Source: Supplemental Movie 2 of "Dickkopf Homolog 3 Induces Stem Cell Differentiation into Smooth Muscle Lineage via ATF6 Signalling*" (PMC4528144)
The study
The authors culture mouse embryonic stem cells (ES-D3 line) on collagen IV in differentiation medium for several days to direct them towards vascular smooth muscle cells, and test what the secreted protein DKK3 does in this process.

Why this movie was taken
It belongs to the contractility assays, a functional check on the differentiated cells. Cells were washed with PBS, stimulated in differentiation medium with 40 mM KCl or 1 mM carbachol, and watched for up to 45 min; the same field was recorded by time-lapse phase contrast. The movie is a single greyscale panel with no fluorescent marker. The file has no caption or label, so it is unsure which stimulus was used, or whether this is an unstimulated control; the main text mentions KCl for the movies. Frame interval, exact duration and scale are not given, and no clock or scale bar is visible in the frames supplied.

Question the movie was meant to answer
Do the cells contract under the condition filmed, and if so, which cells, when and how much?

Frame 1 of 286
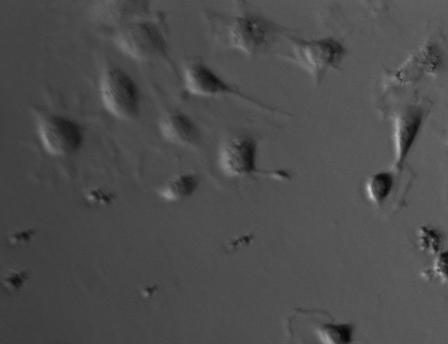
The cells here are mouse embryonic stem cell derivatives being steered towards vascular smooth muscle on collagen IV, and the test is whether they have built a working contractile apparatus. In mature smooth muscle, high KCl depolarises the membrane and opens voltage-gated calcium channels, while carbachol acts through muscarinic receptors. Both raise calcium, so calmodulin activates myosin light-chain kinase and phosphorylated myosin pulls on actin. Integrin adhesions pass that force to the matrix, so a contracting cell should shorten, narrow and thicken, and may pull in its thin edges.

The population is sparse and mixed, as expected of incomplete or uneven differentiation. Several cells have thick oval bodies with thin margins, one central cell trails a long tapering process, and another ends its thin process in a small swelling. Toward one side, a wedge-shaped cell spreads a thin, ruffled sheet at its broad end and narrows to a point beside a compact, rounded cell. These extended processes and sheets imply adhesion and some resting tension, but shape alone does not prove smooth muscle identity. The small granular clumps are probably dead-cell remnants.

One frame cannot show contraction, and the stimulus is unknown. Crawling, tail retraction and rounding before division or death could all mimic shortening, so timing and coordination between cells will matter.

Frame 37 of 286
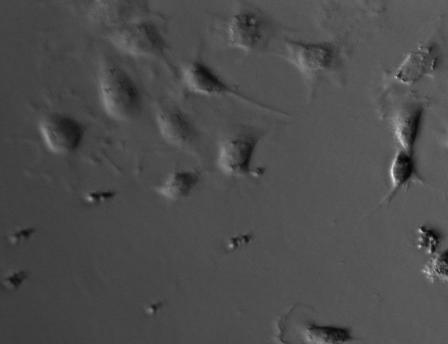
The cells are remodelling one by one, with no shared contraction so far. The clearest shortening is in the cell with the swollen-tipped process: it reels the process in steadily until the swelling sits almost against the body, while the body keeps its width. That fits tail retraction, with actomyosin pulling as distal adhesions release, rather than whole-cell contraction.

The compact cell beside the wedge-shaped cell moves up towards it as the wedge's narrow tail shortens. Tail tension may be pulling it, or it may be crawling; the contact does not tell us which. It then puts out fine processes from its free side, one of which lengthens, so it is probably re-adhering and spreading, not dying.

Elsewhere, the branched upper cell flattens and extends a process, and the lowest cell advances its thin sheet. The long-tailed cell and most oval cells barely change length. Staggered extension and retraction favour motility, though a weak or delayed contractile response remains possible.

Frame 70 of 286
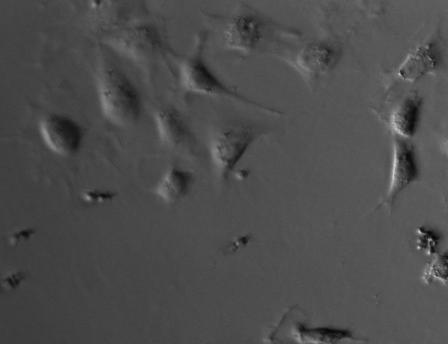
The cells are still reshaping independently, and the right-hand pair shows it best. The compact cell re-spreads, supporting the earlier reading: its body elongates and broadens into a wedge with one taut, straight edge, while its fine processes merge into a single tapering foot. That edge probably marks an actomyosin bundle strung between adhesions. Its partner does the reverse, drawing in its narrow tail until the body is short and blocky, still touching its neighbour. This is the nearest thing to contraction here, but its gradual pace and the neighbour's lengthening fit tail retraction better.

The cell that reeled in its swelling now spreads a thin edge on the opposite side and narrows at its rear, as in polarised crawling. The long-tailed cell keeps its tail but raises a new process from the other side of its body, while the branched cell nearby withdraws its lower processes and rounds. The leftmost cell loses its angular corners and becomes a smoother, slightly thicker oval of almost the same length, so it is drawing in its margin gently. No synchronous shortening is visible, so a population-wide response is still unsupported.

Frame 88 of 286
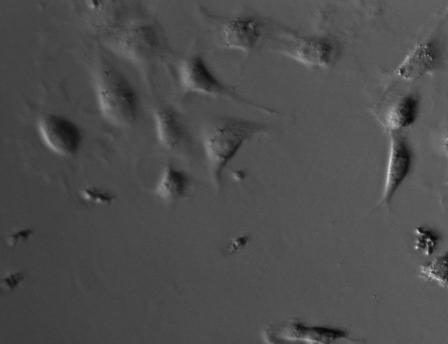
Individual cells keep redistributing tension and adhesion, still without a shared contraction. In the right-hand pair, the lower cell slims from a wedge into a spindle while its foot stays planted and its length barely changes. Its partner rounds further, and their contact thins to a narrow neck. Narrowing at nearly constant length fits tension between two anchored ends, or redistribution of cell volume, better than contractile shortening.

The lowest cell reverses its earlier advance: its thin, angular sheet folds back into a compact lobe against the body, probably because leading-edge adhesions failed and actin flow drew the membrane inward. The long-tailed cell loses its newer process but keeps its tail, and the branched cell draws in its lower process and elongates sideways. Meanwhile, the central crawling cell spreads and grows a pointed extension. It leaves the small swelling clear of its body, so that may now be a shed fragment. Retraction beside extension still favours local motility, and the leftmost oval cell hardly responds.

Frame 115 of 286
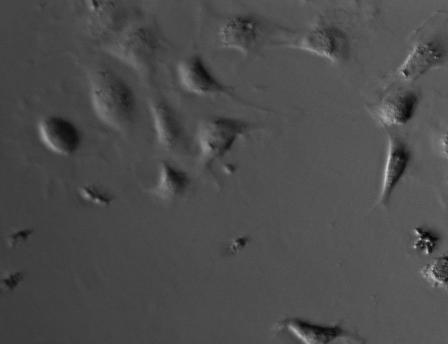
Local shortening and spreading continue side by side, again without a shared contraction. The lowest cell shows the clearest shortening: it absorbs its folded lobe over the first half of the interval, leaving a compact, tapered body. That completes the earlier sheet collapse, so actomyosin retraction after lost adhesion explains it better than a new contractile response, although part of the cell lies outside the field.

In the right-hand pair, the upper cell stops rounding and spreads, while the lower cell keeps its foot planted and its shoulder draws out into a thin strand below the neighbour. Their contact is probably being stretched and may be breaking. The central cell pulls in its lower pointed extension, and the small swelling moves inward with it. This weakens my shed-fragment reading: the swelling may still be tethered by a fine strand.

The long-tailed cell's tail thins and its tip probably pulls back a little. The leftmost oval cell keeps compacting slowly, with a smoother outline and a footprint 2 to 3% smaller. One slow compaction cannot separate sustained contraction from gradual loss of adhesion.

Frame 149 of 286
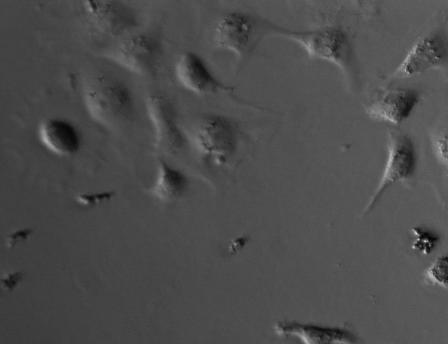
The right-hand pair comes apart and then starts to reconnect, so the cells' responses are local, not a joint contraction. The lower cell loses its strand to the neighbour between frames 119 and 121, confirming the expected break. Its body then gradually broadens while its foot draws out into a longer, thinner process, so it does not shorten overall. Losing the contact probably lets the upper end round up while protrusion or traction extends the anchored foot. The freed upper cell spreads a ruffled sheet sideways above a taut lower edge. From about frame 143 a faint bridge reappears between the two, as the lower cell's upper end extends back toward that edge.

The branched upper cell steadily extends a broad process toward this pair while keeping its bridge to the neighbour behind, as expected of adhesion-supported spreading. The central cell does the reverse, drawing in its pointed corner to leave an oval body with a faint margin. The swelling comes to rest against its edge, favouring a tether or recapture over a free fragment.

The leftmost oval cell compacts further, its footprint now about 13% below the start, while the larger oval cell beside it flattens. Opposite changes in neighbours argue against a shared contraction, though slow contraction in the leftmost cell cannot be excluded.

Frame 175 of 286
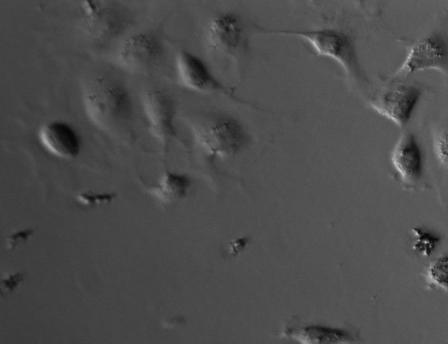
The lower cell of the right-hand pair produces the fastest shortening so far, but it looks like release of a stretched anchor. Its long foot still reaches out at frame 160 and has snapped back to a short, beaded stub by 161; the stub is absorbed over the next few frames while the body slowly rounds into an oval. Such a two-step course fits adhesion failure: elastic recoil of the tensed process, then slower actomyosin retraction. The speck beside the foot drifted in before the collapse and is not a remnant of it. A stimulated contraction could have helped pull the foot loose, but no other cell shortens in step, and the leftmost oval cell is unchanged.

The lower cell's renewed contact with its neighbour tightens and is drawn into a neck. The branched cell's process reaches that same neighbour while its bridge behind thins to a thread, probably linking the three cells mechanically. In the central group, the swelling is no longer distinct as its cell spreads. The triangular cell below blunts its apex while a thin sheet begins to spread from its other side, so it redistributes its adhesions rather than shortening as a whole. The long-tailed cell's tail is now a finer and shorter strand.

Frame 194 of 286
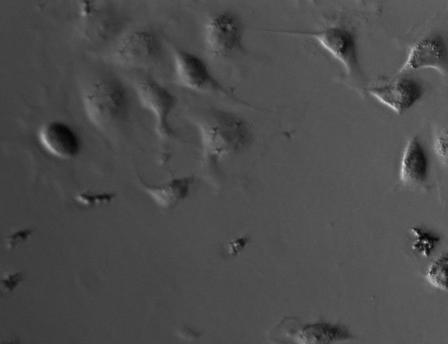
The right-hand pair breaks apart between frames 177 and 178, and both cells respond as if tension between them had been released. The upper cell springs back from its neighbour and compacts abruptly, then re-spreads more slowly, tightening a straight lower edge that probably carries an actomyosin bundle between adhesions. The lower cell keeps a pointed upper end, then slims and lengthens while a thin margin spreads at its base, so re-adhesion follows its recent rounding. A cell that recovers its length this way was probably not held in sustained contraction.

The branched cell's body shifts toward the freed upper cell and compacts while its rear thread persists; its connecting process thins, perhaps as it is stretched.

In the central group, one cell draws its lower process into a taper; the small bead that settles beyond the tip comes in from the side, so it need not have been shed by this cell. The compact triangular cell spreads its thin sheet wider behind a concave edge. The lowest cell also extends a new lamella late in the interval. The leftmost oval cell stays nearly unchanged, so local adhesion turnover still explains more than a shared contractile response.

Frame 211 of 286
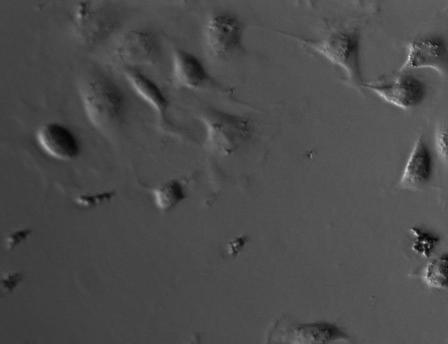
The cells keep rebalancing local adhesion and tension, with compaction in one offset by spreading in others. The compact triangular cell gives the clearest shortening: it draws in the thin sheet and side horns it had just spread, becoming blocky by about frame 208, with small fragments near its former edge. This spread-and-collapse course fits unstable adhesions and actomyosin retraction better than one stimulus-locked contraction. Just above, the tapering cell slims into a spindle as its process bends sideways toward the central cell, so it narrows without clearly shortening.

The branched cell does the opposite, flattening and broadening while its rear thread widens into a taper. Its link to the neighbouring upper cell persists but is drawn out to a narrow point, as expected if the two pull against each other. The freed lower cell widens at its base while its pointed top remains, supporting renewed adhesion after its recoil. The lowest cell's ruffled lamella settles into a flatter, angular sheet. The leftmost oval cell barely changes, so a shared contraction remains unsupported.

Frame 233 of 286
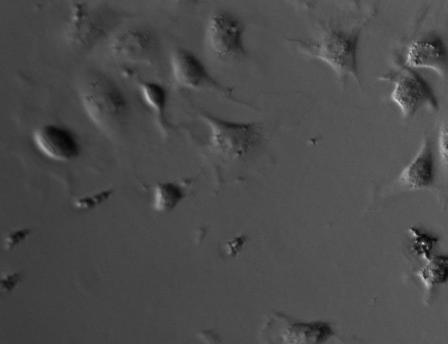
The upper cell of the former right-hand pair loses its link to the branched cell between frames 215 and 217 and recoils, so the link was under tension. Its pointed end collapses and the body is compact by about frame 222, leaving a ragged fringe where the point had been. It then stays compact with an angular near edge and does not clearly re-spread. The dark band across its far side at the end is an out-of-focus thread drifting through the medium. The branched cell keeps its taper at first, so its tip was probably held by the matrix as well as by its neighbour. The lower cell broadens its base, and a faint sheet spreads from it.

The spindle below the long-tailed cell now clearly shortens: between about frames 218 and 226 its upper end pulls in, leaving a bead near its former tip, while its lower process persists. One-ended shortening suggests adhesion release and actomyosin retraction, although a contractile stimulus could have contributed. Its neighbour meanwhile flattens behind a taut upper edge, and the leftmost oval cell barely changes, so there is still no shared contraction.

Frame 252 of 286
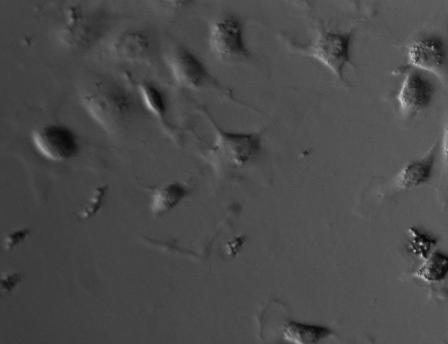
The spindle reverses its shortening, re-extending its upper end from about frame 243 toward the bead it had left behind. Relaxation after a contraction is possible, but renewed protrusion and adhesion at that end fit better. Its neighbour compacts while its upper edge curves inward between two pointed corners, probably a contractile actin arc strung between adhesions.

The upper cell of the former right-hand pair stays a thick, compact body and then lengthens slightly away from its granular neighbour, so its earlier recoil is followed by slow re-spreading. The lower cell narrows its base and draws its body into line with its persistent upper process, while a faint ruffled sheet spreads further from the opposite side. It is elongating along its line of attachment, the opposite of contraction.

The lowest cell compacts behind a thin, rounded lamella. The long thread that drifts across the field below these cells is free in the medium and is not a cell process. The leftmost oval cell barely changes in shape, though faint fibres begin to show beside it, so shared contraction remains unsupported.

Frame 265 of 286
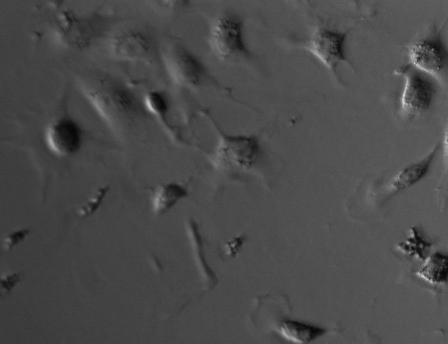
The leftmost oval cell, which had only compacted slowly until now, rounds up. From about frame 253 it draws in its long axis, and by 265 its outline is nearly circular, while fine fibres fan out from it to the substrate. These look like retraction fibres left at old adhesions as cortical actomyosin tightens. Mitotic rounding is a good candidate, but no chromosomes or division are visible. A late contraction or detachment could look similar: in HeLa cells, interphase cells losing adhesion also round by ROCK-driven contractility and leave retraction fibres (PMC10165398).

The spindle shortens again: from about frame 259 its upper body gathers into a small, thick bulb while its lower process stays extended. This reverses the recovery I noted and fits repeated one-ended retraction. Its neighbour does the opposite, broadening as its inward-curved upper edge flattens, so that edge's tension has probably eased. The long-tailed cell also keeps flattening.

The lower cell of the former right-hand pair stretches into a slender spindle between its upper process and its spreading sheet, while the upper cell becomes blockier. Two cells round while others extend, so shared contraction is still unsupported.

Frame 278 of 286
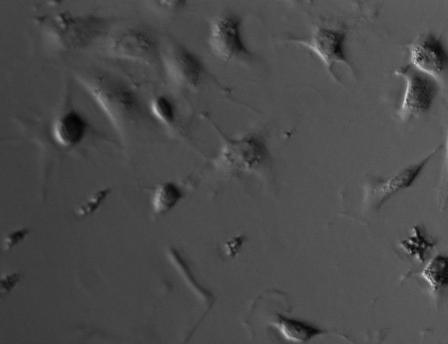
The spindle completes its collapse from the other end. Its upper body had already gathered, and from about frame 271 the thick lower process thins and drains toward the body, leaving a small oval cell with a fine strand running toward its flattened neighbour. Losing both ends in sequence fits stepwise adhesion release with actomyosin retraction; a delayed contraction remains possible. The compact triangular cell also rounds, drawing in its pointed corner and leaving faint fragments that are probably membrane remnants.

The leftmost cell stays rounded on clear retraction fibres, but its footprint keeps shrinking and its body shifts toward the flattened oval cell beside it. That movement suggests that adhesions on the far side are giving way while fibres on the near side pull. It shows no furrow, blebbing or re-spreading, so mitotic rounding, sustained cortical contraction and early detachment remain unresolved.

The lower cell of the former right-hand pair loses much of its ruffled sheet, leaving faint traces, while its body lengthens and forms angular corners. The blocky upper cell's free edge curves inward between two pointed corners, as a tensed actin arc between adhesions would. These differing responses still favour local adhesion turnover over shared contraction.

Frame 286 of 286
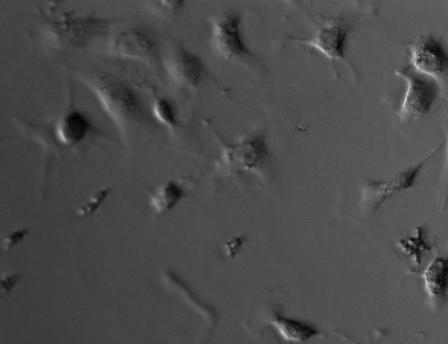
The compact triangular cell reverses its recent rounding: from about frame 281 its domed body loses height and flattens toward its free side, becoming angular. This return to spreading after collapse fits renewed adhesion and protrusion better than sustained contraction. The collapsed spindle stays small but tapers at its lower end, so it may be re-anchoring.

Elsewhere, thin membrane is lost. The lowest cell's rounded lamella persists to about frame 283 and is mostly gone by 285, while its body keeps its shape, suggesting edge retraction, though slight defocus may hide a remnant. The branched cell's looped lower process opens into separate fine strands, probably as the membrane joining them withdraws.

The leftmost cell remains thick and small on its retraction fibres but is no longer spherical: it becomes angular where fibres attach and has edged further toward its flattened neighbour. A mitotic cell would be expected to hold a rounder shape, so this slightly favours partial detachment or contraction, but no outcome is seen. Overall, shortening has been local, staggered and often reversed. The movie shows active motility but no synchronous contraction; without the stimulus or a control, weak responses in single cells cannot be excluded.

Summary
These stem-cell derivatives balance actomyosin tension against adhesion to the collagen IV matrix. They spread where adhesions hold and recoil where they fail. Smooth muscle contraction would use myosin too, driven by calcium. Each cell changed on its own schedule. By frame 37 one central cell had reeled in a process, and by 88 it had spread again. The right-hand pair narrowed their contact (88), lost it (119–121), bridged again from about 143, then separated abruptly (177–178). The lower cell's long foot snapped back between 160 and 161, and the cell re-extended by 194. The upper cell recoiled after losing its link to the branched cell (215–217), stayed compact, then slowly lengthened. The upper-left spindle shortened at 218–226, recovered from about 243, then collapsed from 259 to 278. The leftmost cell compacted slowly, its footprint shrinking by about 13% by frame 150, and rounded at about 253–265. Over the first 150 frames the larger oval cell beside it flattened, and the long-tailed cell flattened later.

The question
The movie answers this partly. Individual cells shorten, but no shared contraction is visible. The clearest cases are the right-hand lower cell (160–161), its upper neighbour (177–178 and 215–222), the spindle (218–226 and 259–278) and the leftmost cell (slowly to 150, then 253–265). Most other shortening was one-ended, followed loss of a process or contact, or reversed. The long-tailed cell's tail thinned and shortened gradually but stayed anchored. Adhesion turnover and motility explain this better than a stimulus-locked response. The best candidate for slow contraction is the leftmost cell's gradual compaction, but its neighbour did the opposite. The paper's companion movie, also unlabelled, shows one cell lengthening into a spindle while the other lengthens, then draws in its processes late, so it supplies no clear control. Weak or late contraction in single cells remains possible, because the stimulus, its timing, the frame interval, an identified control and smooth muscle markers are all missing. I cannot give a contraction percentage for the population.

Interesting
First, the leftmost cell compacts slowly, rounds on retraction fibres, then turns angular and shifts toward its neighbour by frame 286 without dividing. Mitotic entry is possible (low to moderate confidence) and would mean this derivative still proliferates. Late contraction or partial detachment could look alike. In HeLa cells both kinds of rounding leave retraction fibres, but the fibre tips stay put in mitosis and slide during detachment (PMC10165398). A DNA label, phospho-histone H3 staining, tracking of fibre tips and longer filming would separate them.

Second, cells recoil within a frame or a few when contacts break (177–178 and 215–217), so contacts probably carry tension between neighbours (moderate to high confidence). Whether cadherin junctions carry it is a guess. Traction force microscopy, laser cutting of bridges and cadherin imaging would test this.

Third, the compact triangular cell repeatedly spreads and collapses (thin sheet spreading at 165–194, blocky by 208, rounded at 278, flattening from 281). Unstable adhesion or pulsed RhoA–myosin activity could drive this (low confidence on cause). Calcium and RhoA reporters with labelled paxillin, with and without ROCK inhibition, would distinguish these from calcium-triggered contraction.

